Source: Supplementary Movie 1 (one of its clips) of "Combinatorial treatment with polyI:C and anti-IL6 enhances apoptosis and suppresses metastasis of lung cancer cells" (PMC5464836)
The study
The authors treat human non-small cell lung cancer lines with polyI:C, a synthetic double-stranded RNA that activates the receptor TLR3, and test its effects on survival, growth and movement.

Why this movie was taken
It is part of a scratch wound assay of cell motility. A549 or NCI-H292 cells were grown as a monolayer in 96-well plates, scratched with a 96-pin wound maker, given PBS (control) or polyI:C at 10 or 50 µg/mL, and imaged in an IncuCyte live-cell system. Nothing in the frames says which line or treatment this clip shows. Single panel, greyscale transmitted light, no fluorescent marker stated. The blue overlay is not explained; it is probably the analysis software's mask of the wound. Field 1.43 x 1.84 mm, scale bar 300 µm. The printed clock runs from day 0, 0:00 to day 1, 12:00 (36 h); the paper states 30-min intervals over 24 h, so the exact interval is unsure.

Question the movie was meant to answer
How do the wound width and the cells at its edges change over time under this condition?

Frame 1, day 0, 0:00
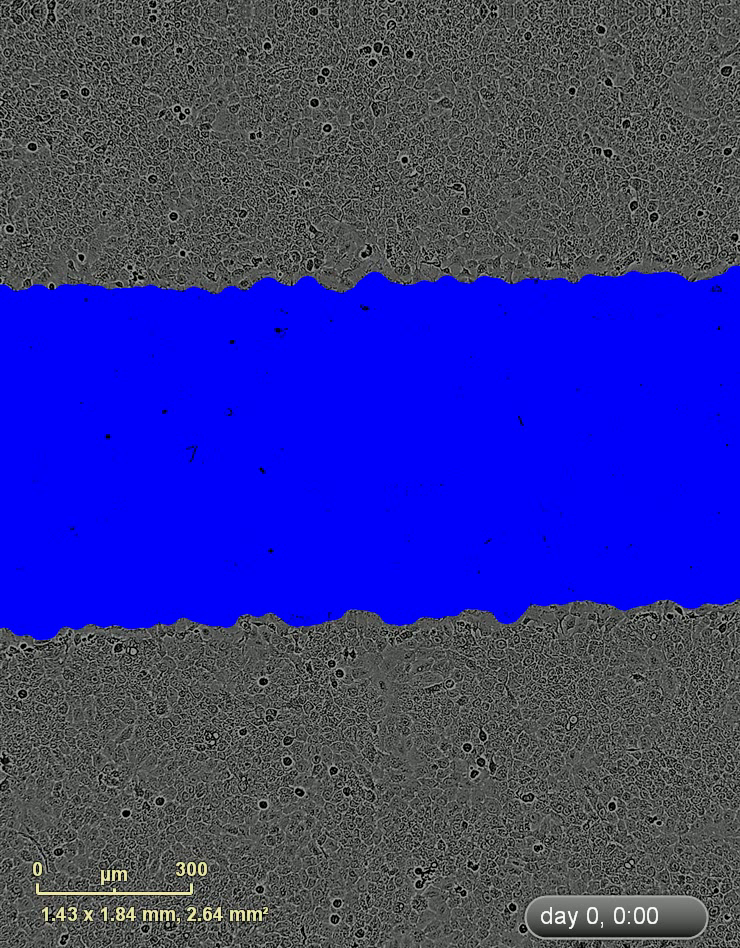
This is a sheet of human lung cancer epithelial cells, A549 or NCI-H292, just after a pin has scraped a strip of it away. In an intact sheet, each cell is held by neighbours on all sides. Removing those neighbours gives the margin cells a free edge, and in other epithelia such cells respond by extending actin-driven lamellipodia, gripping the exposed surface through integrins and pulling the followers behind them through cell-cell junctions. Proliferation and cell spreading can also help fill a gap over a day or more. The assay asks whether TLR3, activated by polyI:C, alters this closure; TLR3 signals through TRIF to NF-κB and IRF3, so any effect may need hours of new gene expression. Whether these cells received polyI:C or PBS is not stated.

At time zero both sheets are confluent and tightly packed, with round, dark-centred cells scattered among them that could be mitotic, dying or loosely attached. The gap, probably outlined by the software mask, is about 650 µm wide, many cell diameters, and almost empty apart from small remnants. Its margins are nearly parallel and only gently scalloped, with no obvious leader cells or long protrusions, so they still mainly record the scrape rather than a migratory response.

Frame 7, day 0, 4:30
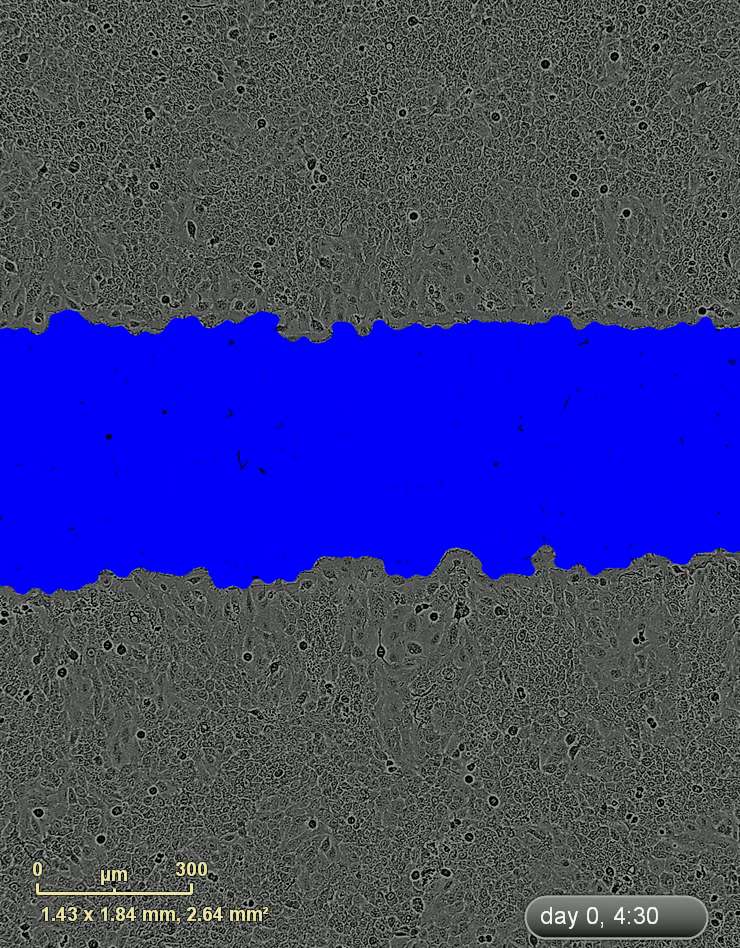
Both sheets have begun closing the wound by moving as cohesive fronts. The gap has narrowed from about 650 to 475 µm, each margin advancing roughly 85-90 µm, and movement is already visible by 45 min. About half of the advance comes in the first 1.5 h, after which the fronts slow, to about 13 µm per hour each by 4:30. So early a start suggests that existing actin and adhesion machinery responded to the free edge, while new TLR3-driven transcription, if these cells received polyI:C, would have had little time to act.

Many cells several rows behind the margins are now larger, flatter and often elongated toward the gap, with no obvious tears, although one group behind the lower margin was already large and flat at 0:00. Released from crowding, the margin cells probably spread and crawl while junctions pass the pull backward. Spreading probably supplies much of this early gain, and 4.5 h is short for division to add much. On the lower margin, two rounded bulges have grown ahead of their neighbours, possibly forming leader groups, though lamellipodia are not resolved.

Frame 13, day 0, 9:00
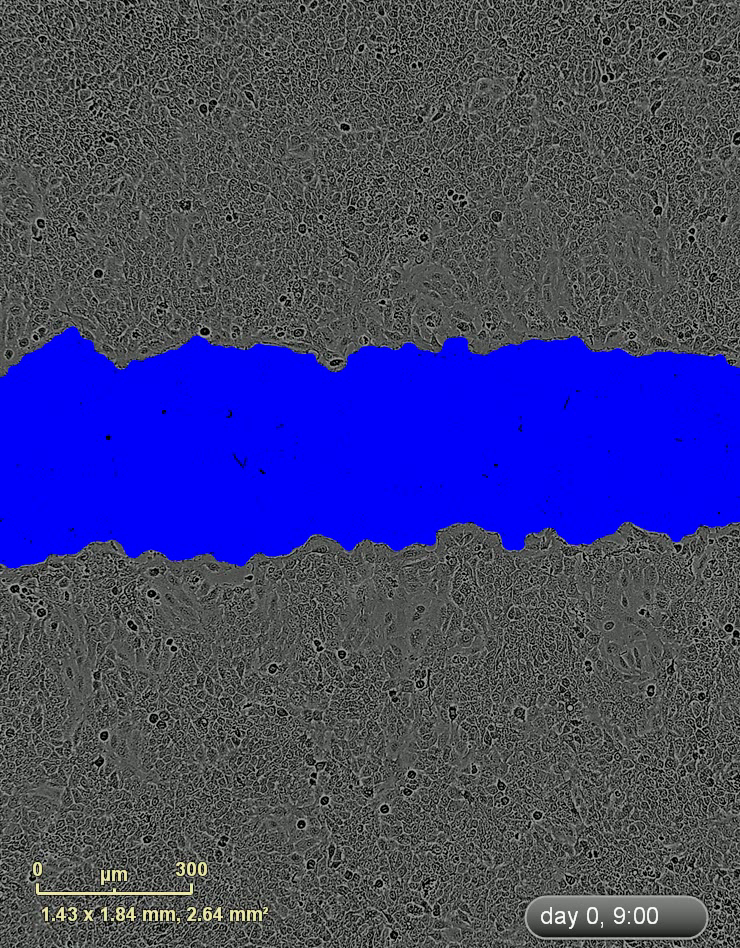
The fronts pass through a lull and then begin to pick up, as early spreading gives way to sustained collective migration. The gap has narrowed from about 475 to 375 µm, each sheet contributing roughly 50 µm, or about 11 µm per hour. The pace first falls below the 13 µm per hour seen before 4:30, to about 10 between 4:30 and 6:00, then rises to about 12 by 9:00. One reading is that relief of crowding runs out before active crawling is fully under way. Patches of enlarged, elongated cells still lie well behind both margins, so the followers are probably being drawn along or crawling actively, with junctions keeping the sheet continuous.

The broad bulge on the lower margin advances only at the pace of the front. The narrow one stalls until about 8:15 while its neighbours catch up, which weakens the earlier suggestion that it was a leader group. One lower-margin pocket holds still while its neighbours advance, then is bridged across its mouth by 9:00. The masked edge jumps about 40 µm in 45 min, too fast for crawling, and a smooth patch, bare or under a thin lamella, remains enclosed behind it. Beside this pocket a touching rounded pair at 7:30 and a rounded cell with a pale bar across it at 8:15 show that cells probably divide close to the free edge.

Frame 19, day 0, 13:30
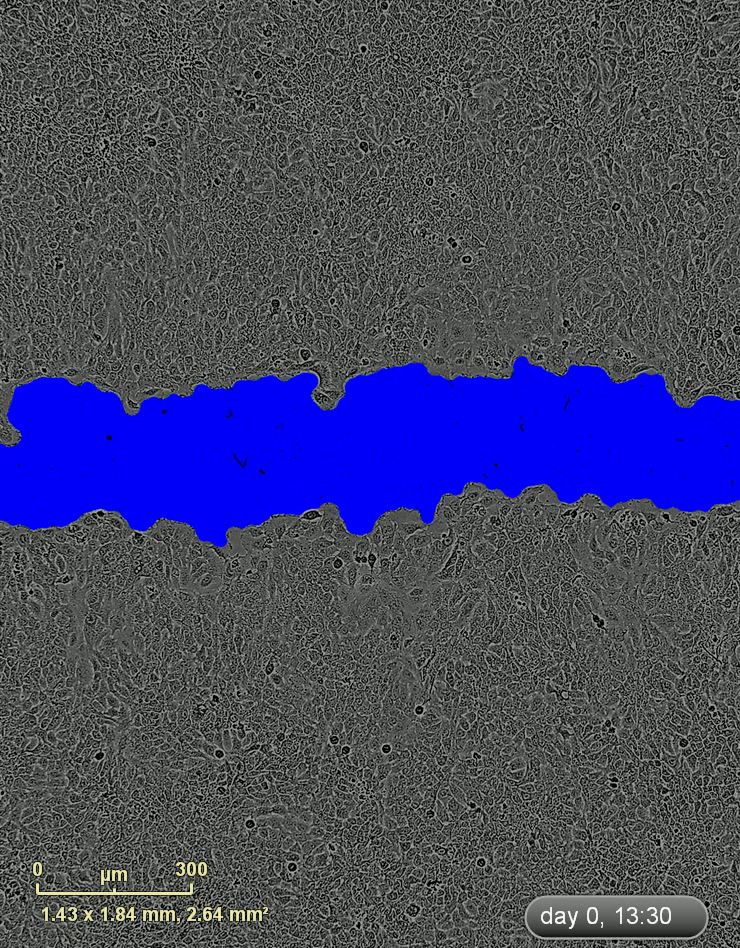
Both fronts keep up their collective migration and, if anything, speed up slightly: the gap narrows from about 380 to 250 µm, each sheet advancing roughly 60-65 µm, or about 14 µm per hour against 11 before. Sustained pace this long after crowding was relieved favours active crawling over passive spreading.

Cohesion is still shaping the edge. In the upper sheet, a small group led by a rounded cell pushes out on a narrow neck, moving about 25 µm per hour at first, then nearly stalling as neighbours broaden its base. It probably leads only briefly before junctional tension restrains it. A pocket in the lower margin advances only about half as far as the front. The finger now at the field's edge appeared within 45 min, too fast for forward crawling, so it probably entered sideways from outside the view.

Fewer round, dark-centred cells remain, although focus may contribute, so nothing here suggests rising TLR3-driven death.

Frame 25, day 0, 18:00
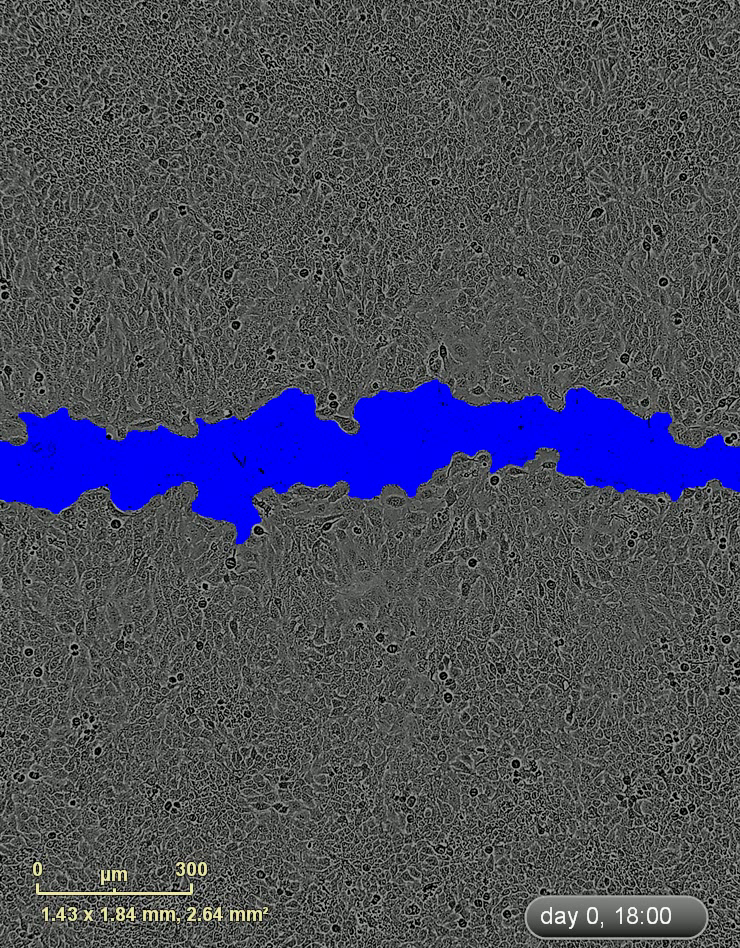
Both sheets are still migrating as cohesive fronts, a little more slowly: the gap narrows from about 250 to 145 µm, the upper margin gaining roughly 58 µm and the lower 43 µm, or about 13 and 10 µm per hour. The fronts have not met, so contact inhibition between opposing cells cannot explain the slowing.

One pocket in the lower margin fills by about 16:30 as its flanks converge. The base of another moves forward with the front until 17:15, then falls back by about 25 µm to make a narrow cleft by 18:00. Two cells that have rounded up, one with a pale bar like a metaphase plate, now lie at the cleft's wall and tip. Cells that let go of the surface to divide probably open the margin locally. The upper sheet's small leading group gains about 45 µm, slightly less than the front, while its tip shifts sideways, consistent with tethering.

Rounded, dark-centred cells have become about three times denser throughout both sheets, reversing the earlier decline. Some are paired, suggesting division; others form irregular clusters that could be dying cells. Their spread far from the wound points to a sheet-wide process. Two companion clips in the same format show a similar rise over these hours, so it is not peculiar to this condition and cannot be assigned to TLR3.

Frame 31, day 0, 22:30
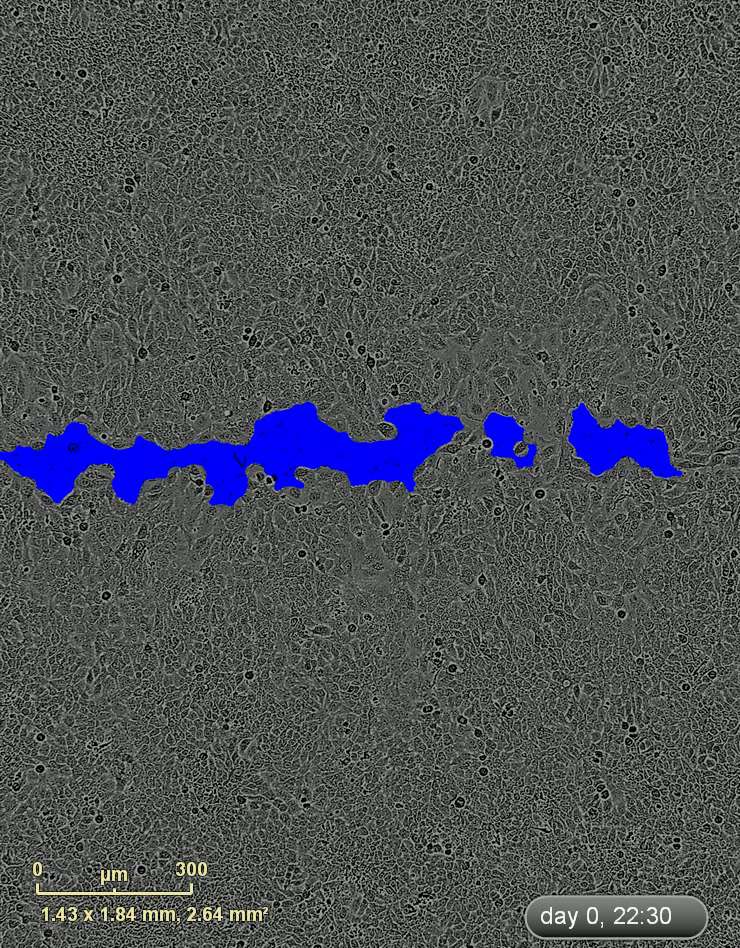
The two fronts are now meeting, so closure shifts from parallel advance to bridging. Averaged along the wound, the gap falls from about 145 to 70 µm, or roughly 8 µm per hour per sheet. First contacts appear by 21:45, at the lower sheet's broad bulge and near one end of the field. By 22:30 a finger from the upper sheet, already present for hours but lengthening since about 20:15, also joins the lower sheet, splitting the wound into separate pockets. The bridges persist, so opposing cells are probably forming new junctions, though these are not resolved. Contact can now contribute to slowing, but much of the margin is still free.

The deep cleft's narrow tip is covered again within 45 min, while the rounded cell on its wall gives way to a touching rounded pair, probably its two daughters. Division therefore seems to open the margin only briefly. The pocket's base then advances about 25 µm by 22:30, much like the lower front as a whole. The upper sheet's small leading group has moved about 75 µm sideways with only about 15 µm of forward gain. Rounded cells have not kept accumulating, giving no support for progressive death.

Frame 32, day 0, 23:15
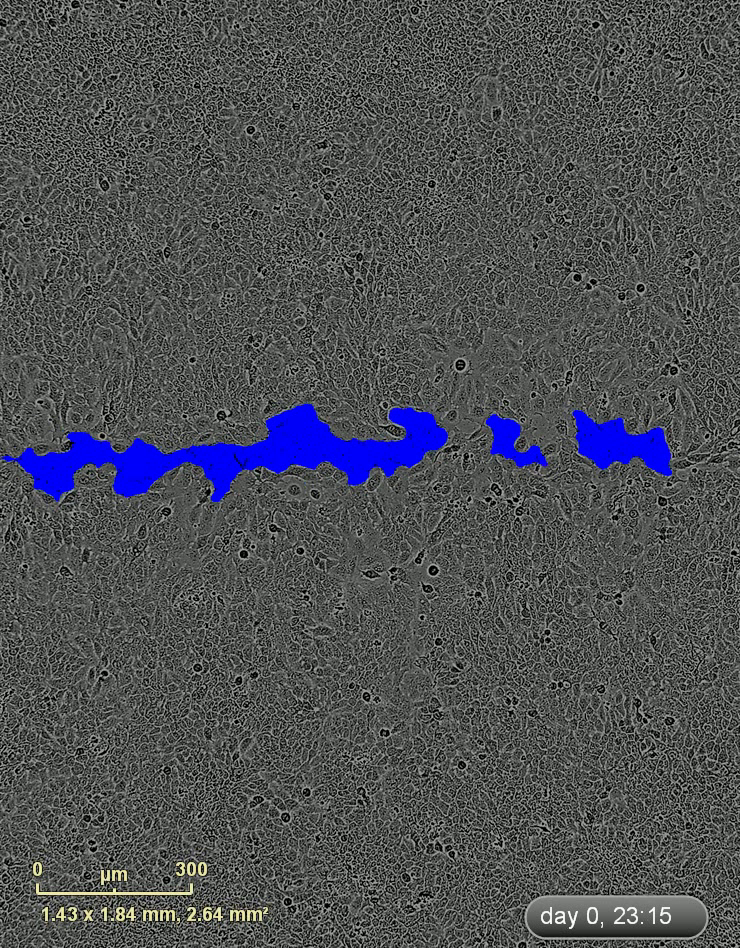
Local closure now comes mainly from cells converging on pockets from their sides: the open area shrinks by about a fifth in 45 min, while several pocket bases barely move. One lower-margin pocket becomes a tapered cleft as its right flank moves in. Beside it, a shallow recess that had opened next to a rounded margin cell by 22:30 fills again with broad, flat cells, probably spreading over the substrate. In the upper sheet's deepest alcove, one wall advances about 20 µm while the base holds, so pull along the margin probably matters as much as push from behind. The bridge at the lower sheet's broad bulge widens from about 40 to 75 µm, supporting stable contact, while the one under the upper sheet's finger holds at about 63 µm. The small leading group still slides sideways, by about 15 µm.

At one end, the upper sheet reaches a lone cell that the mask had counted as open wound, slightly exaggerating closure there. Many rounded cells have disappeared or changed place while others appear, which fits brief mitotic rounding or drifting loose cells better than a fixed build-up of dead ones.

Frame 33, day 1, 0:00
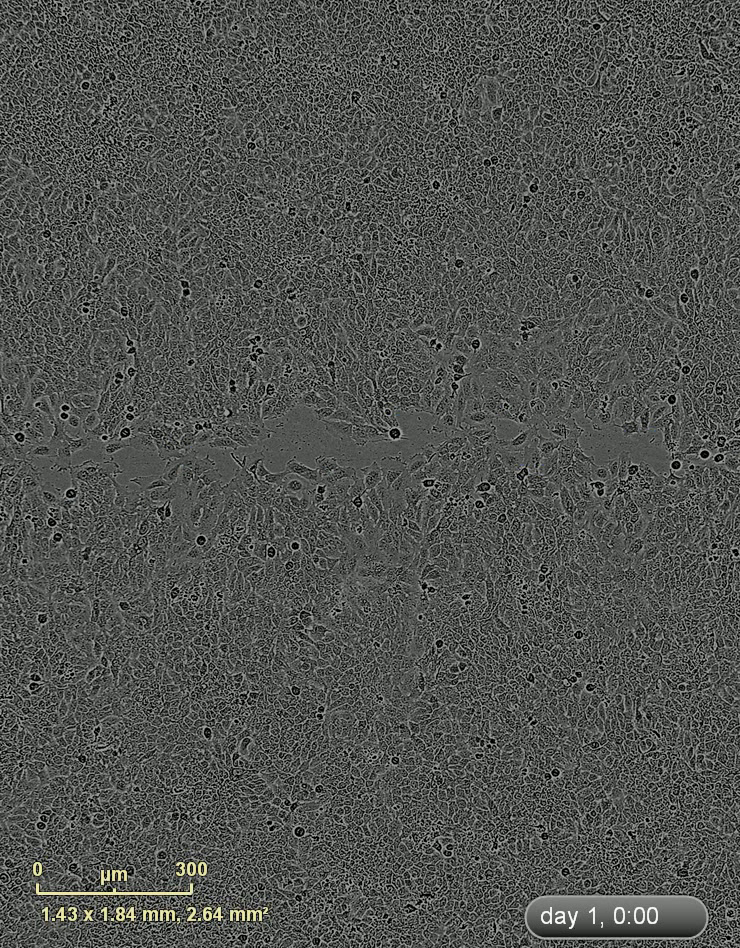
The wound is still open. The software mask is missing from this frame, so its disappearance is not closure. The unmasked margins show that cells reach the bare surface with thin, ragged lamellae and fine processes, especially from the lower sheet, direct support for the crawling that earlier notes could only infer. Some of these thin lamellae may previously have lain under the mask, so front advance over these 45 min cannot be measured across the switch. Still, the base of the upper sheet's deepest alcove stays where it was, and the large pocket near the other end of the wound stays open, while thin lamellae cover much of the small pocket between the bridges.

What changes most is cell shape. The upper sheet's small leading cell has rounded up almost in place, with fine fibres still attached, probably because it is entering mitosis or losing adhesion. Rounded cells, some in pairs or short chains, roughly double near the wound, back to about their density at 21:00, while their number farther back is unchanged. A change of focus should have affected the whole field, so the local rise is probably real. It is too abrupt to interpret as steady turnover: division, detachment or death are all possible. It cannot be assigned to TLR3.

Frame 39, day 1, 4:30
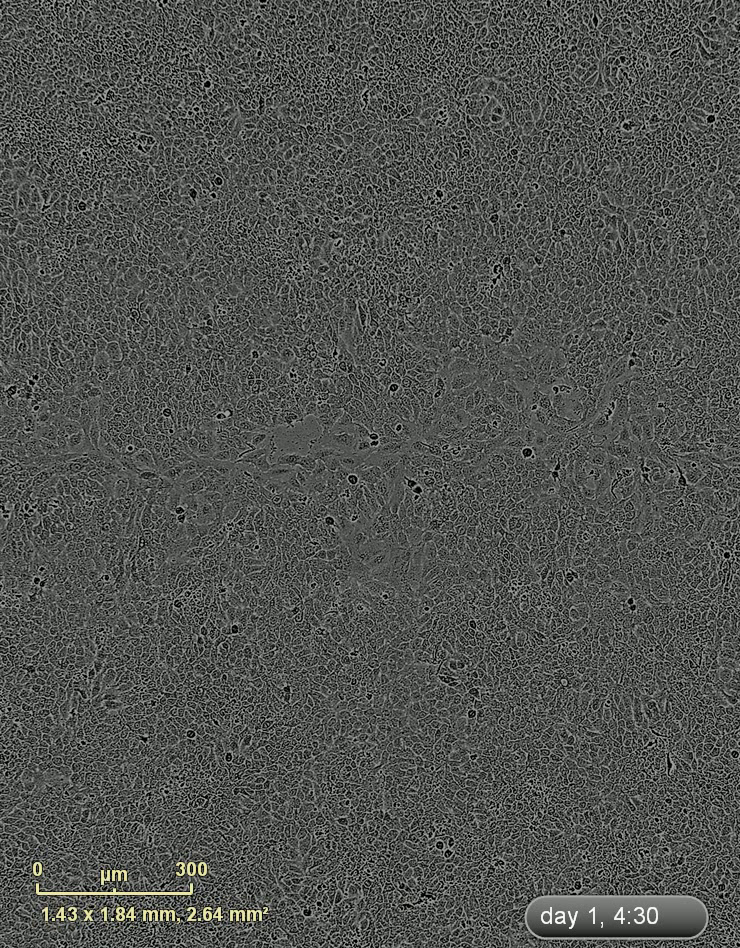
The two sheets have merged along nearly the whole wound, turning two migrating fronts into one almost continuous epithelium. The smaller pockets, including the large one near the end of the wound, seal mostly by about 3:00. By 4:30 the main remnant is the upper sheet's deepest alcove, now a smooth, probably bare patch about 90 µm wide. Its base has moved only about 25 µm, while the facing lower sheet gained about 40 µm and one side wall far more, so it shrank mainly from the sides and from across the wound.

Where the fronts met, cells now lie long and flat along the seam, across their former direction of travel. Contact probably suppressed forward protrusions and turned the cells sideways, while new junctions may hold them; neither is resolved.

Rounded cells fall steadily, from numerous at 0:45 to sparse from about 2:15, while both sheets stay continuous. This argues against progressive death. Some of this is division: at the edge of the wound, a rounded cell with a pale bar across it at 0:45 is replaced by a touching pair at 1:30. The small leading cell has flattened again by 1:30, so it had not been lost. Loss of loose cells could account for others.

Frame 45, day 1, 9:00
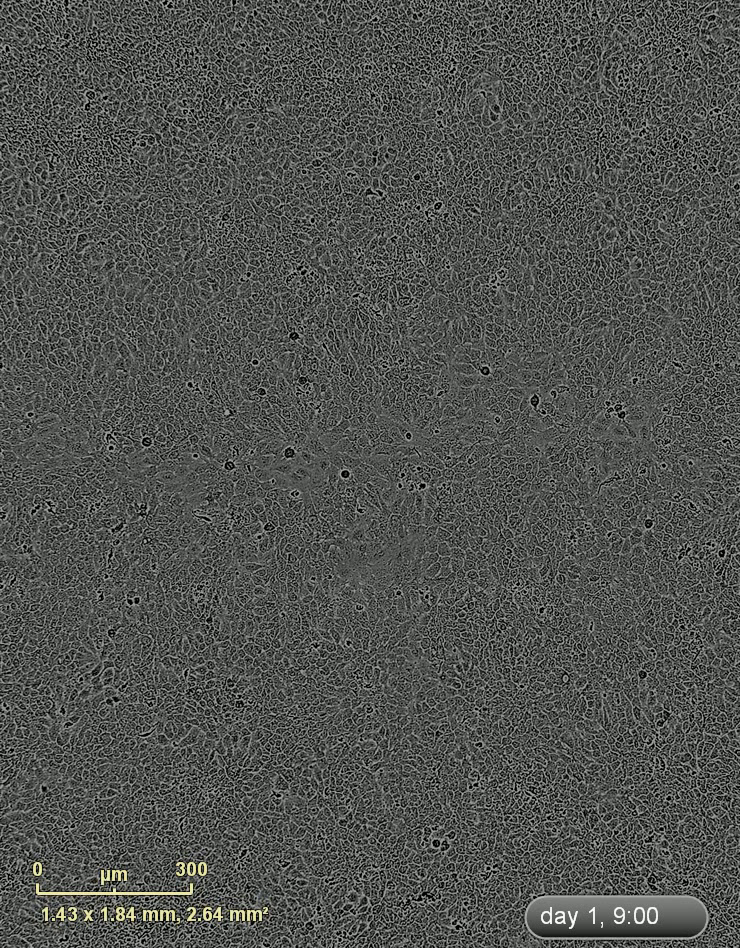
The sheet is now remodelling its seam, having sealed its last clear opening. The alcove patch shrinks to a thin strip by 6:00 and is covered by flat cells by about 6:45, roughly 31 h after wounding. Its base keeps moving forward, by about another 20 µm, as the facing cells close in, so the last opening fills from all sides.

The continuous line of elongated cells along the seam breaks up, leaving patches of broad, flat cells with more varied orientations. Probably the cells exchange neighbours and even out tension across new junctions. They remain larger than the tightly packed cells farther back, so the gap is covered but its density has not recovered.

By 9:00, several isolated, smoothly rounded cells lie near the seam, and most similar cells come and go between frames. They are probably dividing, perhaps favoured by spreading, since stretch promotes division in other epithelia [PMC12571905]. Dark fragments beside the seam could be dying cells, but there is no widespread loss.

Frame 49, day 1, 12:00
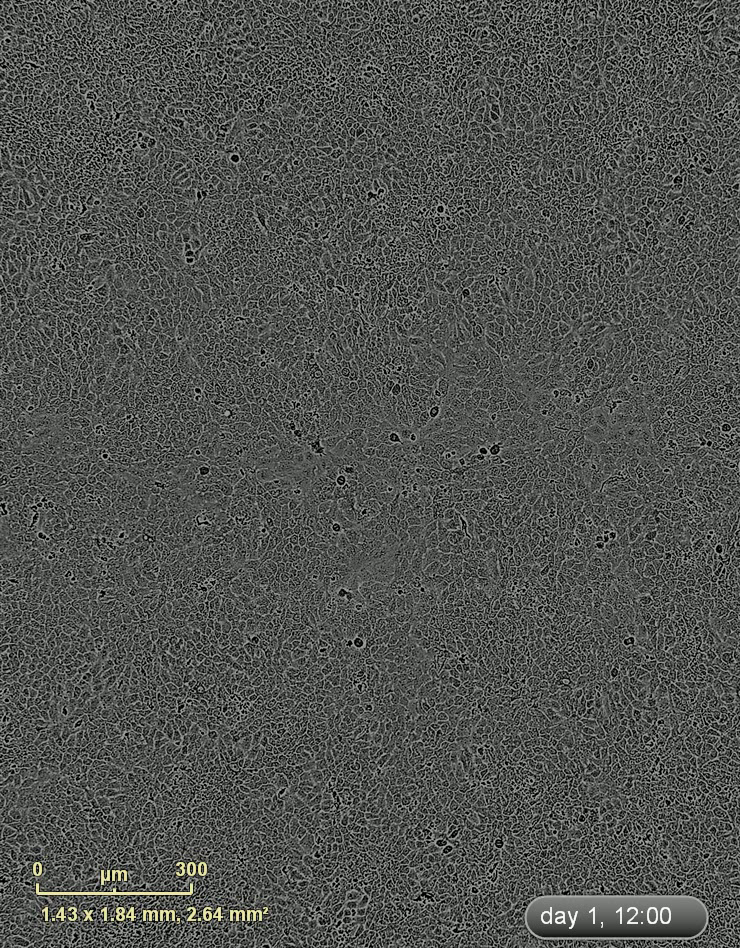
The sheet stays closed and is now maturing, as the cells covering the former wound slowly return to tighter packing. No gap reopens. The broad, flat patch within the lower sheet's advanced region shrinks by very roughly a third as small, cobblestone-like cells replace its edges, and flat cells along one stretch of seam become less distinct. Other flat patches persist, so density recovers unevenly. Neighbours probably move in while some cells divide, and tighter junctions may help each cell grow taller; thickness is not measured.

Most smooth, rounded cells near the seam and farther back change or vanish within 45-90 min, as expected for mitotic rounding, though loose cells could also drift. One beside the seam, already round at 7:30, is still round at 11:15, too long for an ordinary mitosis, so it is probably arrested, dying or loose. Some dark clusters also stay in place throughout, and irregular dark fragments appear at the seam by 12:00. These are probably debris or a few dying cells, without widespread loss.

The cells therefore retained the ability to migrate, merge and hold a continuous sheet through 36 h. This is not inevitable in the assay: a companion clip in the same format is still open at 36 h, with more rounded cells. Because no clip prints its treatment, this cannot show whether TLR3 was activated or altered closure.

